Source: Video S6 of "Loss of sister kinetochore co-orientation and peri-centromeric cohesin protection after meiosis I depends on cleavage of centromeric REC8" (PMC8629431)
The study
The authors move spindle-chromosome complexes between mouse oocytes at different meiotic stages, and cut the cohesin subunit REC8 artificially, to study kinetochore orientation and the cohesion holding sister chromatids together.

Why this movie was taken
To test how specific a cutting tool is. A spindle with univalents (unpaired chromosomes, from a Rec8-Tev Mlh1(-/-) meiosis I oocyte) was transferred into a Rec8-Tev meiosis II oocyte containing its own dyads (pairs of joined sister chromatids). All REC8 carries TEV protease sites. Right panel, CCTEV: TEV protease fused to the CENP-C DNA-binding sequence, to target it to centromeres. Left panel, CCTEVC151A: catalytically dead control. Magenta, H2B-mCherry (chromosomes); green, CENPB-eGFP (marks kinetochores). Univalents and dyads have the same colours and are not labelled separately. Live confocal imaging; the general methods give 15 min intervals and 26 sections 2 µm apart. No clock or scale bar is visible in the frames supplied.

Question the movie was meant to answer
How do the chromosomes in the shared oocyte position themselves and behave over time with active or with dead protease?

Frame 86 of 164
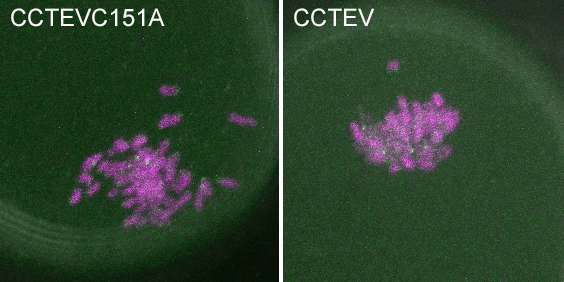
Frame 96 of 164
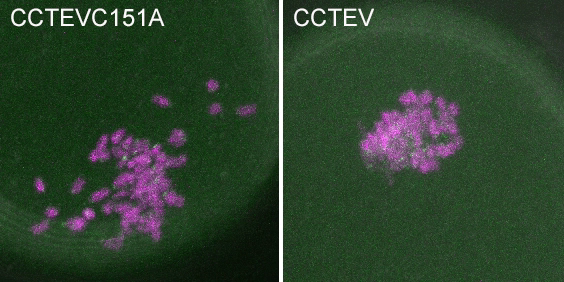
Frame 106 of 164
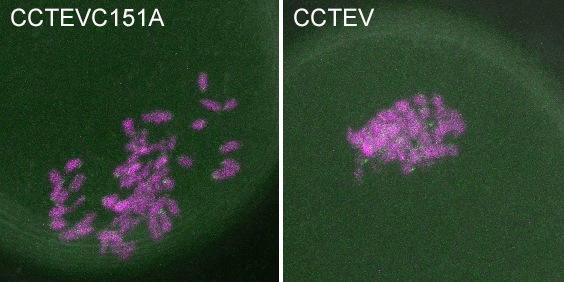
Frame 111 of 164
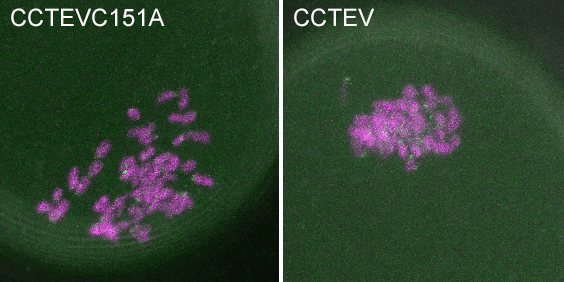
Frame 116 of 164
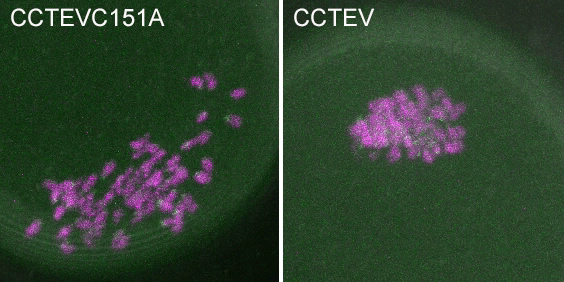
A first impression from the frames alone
The whole control plate is lost, so the host dyads may have dispersed too. Seen: a dense central core persists through about frame 121. From 126 to 164 no distinct band is left, only cortical clumps, a far group and rods between them. Established: dyads with intact pericentromeric cohesion should biorient and hold a metaphase II plate, even if univalents shuttle. Inference: wandering univalents explain the outliers but not the loss of all plate structure. Univalents sharing the spindle may disturb dyads, for example through spindle elongation, pole splitting or shared error-correction signals. Alternatively, the dyads may have weakened cohesion during prolonged arrest. An unseen band, viewed obliquely or buried in a clump, remains possible.

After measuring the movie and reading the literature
Control chromosome band breaks up late in movie
In the one control egg filmed with two chromosome sets, the central band of chromosomes breaks up after about six hours, later than the last picture the paper printed, but the movie cannot tell whether the egg's own chromosomes left the band or are hidden in one of the clumps that remain.

What cannot be tested comes first: the two sets share one colour, tubulin is absent, and one oocyte per condition is shown. The fate of the dyads and the cause are therefore unproven.

The control oocyte should hold 40 univalents, which cannot biorient, and 20 dyads, which can (established chromosome numbers). The reader saw the shared plate vanish and suggested that dyads dispersed too.

The loss of the visible band is real in 1 of 1 dead-protease oocyte and absent in 1 of 1 active-protease oocyte. There are 33 time points, ending at about 517 min by matching Fig 6B. The richest 6 x 12 um strip falls from 0.61 to 0.31 of signal, while with active protease it rises from 0.50 to 0.61. The array lengthens from 15-19 to 36-42 um. The largest clump drops to 0.21 at frame 116, about 382 min, although clumps re-form elsewhere and reach 0.47 at frame 141. Signal does not fall.

Whether dyads left cannot be decided. A simulated 20-dyad plate gives a strip share of 0.28-0.37, but no plate with most rods clustered at two poles gives 0.27-0.36; the movie gives 0.27-0.36. Total area lies nearer the plate simulations, but depends on overlap. A right-hand clump could hide a plate. Isolated rods keep their median size, but small ones rise from 3 of 41 to 12 of 95 to 19 of 98, so some sister separation is not excluded.

The simplest cause is univalent behaviour, an inference. One Mlh1(-/-) oocyte with univalents alone ends as two distant groups. In one mmc8 oocyte univalents spread while host bivalents on a separate spindle in the same cytoplasm stay compact, which argues against a diffusible signal acting alone, but at MI. There the univalents did not spread progressively (103 to 98 px), which counts against lengthening as a constant result.

The paper reports univalents moving between poles and dyads forming a plate in this control. Its figure stops at 337 min, before the core fails, and the passages I read do not mention the breakdown. The conclusion on CCTEV rests on the active panel and spreads and is not contradicted; only the duration of the control's plate in this oocyte is in question. The nearest paper opened, PMC3898714, has univalents without a plate in MI; PMC3149067 has late scattering in mitosis. What is left as new is a late band loss in one mixed MII oocyte.

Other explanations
Fates of the dyads (sum to 100%):
1. A small plate persists inside a clump or seen obliquely: about 40%. For: simulated 20-dyad plate gives strip 0.28-0.37, observed 0.27-0.36; late area 5284-6200 px is nearer simulations with a plate (5975-6245) than without (6414-7251). Against: no-plate simulations with 70% of rods clustered at two poles give 0.27-0.36 too; area also falls with any clumping or depth overlap; the right-hand clump is ragged and varies 0.13-0.27.
2. Dyads also leave the band with cohesion intact, by spindle lengthening or pole splitting: about 40%. For: no clean band, three separated clumps. Against: no dyad is identified; the area comparison above.
3. Dyads lose cohesion (cohesion fatigue as in PMC3149067): about 15%. For: late scatter; small isolated rods rise to 19 of 98. Against: median rod area does not fall; Fig 6C spreads show paired dyads, time of fixing not in the caption; clumps untested.
4. Anaphase or spontaneous activation: about 5%. Against: no clean two-way separation, cytokinesis or decondensation by 517 min.
Focus, projection or bleaching as sole cause of the lost band: unlikely.

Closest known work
Nearest: PMC3898714 (opened, passages): Mlh1(-/-) univalents and TEV-made chromatids move back and forth without a plate, in arrested MI oocytes. Same: univalent behaviour. Differs: no host dyads, MI. Left as new: only that a mixed univalent-dyad array in an MII oocyte first has a band and loses it at about 382 min, in 1 oocyte.
PMC3149067 (opened, passages): scattering after long metaphase arrest by partial cohesion loss. Same: an existing plate scatters. Differs: mitotic human cells, no univalents.
PMC4507009 (abstract opening only): bivalents separate into univalents in aged mouse oocytes; differs in stage and number.
PMC12457643 (opened, keyword search): nothing on univalents beyond a reference.
Recalled lead, not tested: Woods et al. 1999, over-elongating spindles in Mlh1 mutant oocytes; not returned by my searches.

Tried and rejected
Strip share as a test of dyad fate: rejected. My first simulation seemed to favour a plate, but its no-plate case had no pole clustering; with 70% of rods at two poles the no-plate value is 0.31 (0.27-0.36), the same as observed.
Total area: nearer plate simulations, but sensitive to overlap, so not decisive.
Rod size: median flat, small share rising; my earlier statement of a steady median 'throughout' was wrong, since frames 16 and 21 have medians 43.5 and 38.5 from two objects each.
CENPB dots to tell the sets apart: not attempted, too faint and not set-specific. Green background as a spindle shadow: no usable outline.
Frame-to-frame overlap: 0.70 to 0.47 in C151A, 0.55 to 0.79 in CCTEV; does not separate the sets.
Limits: mmc9 thresholds catch only part of the early chromosomes; mmc8 host signal was scaled 2.2-fold before thresholding.

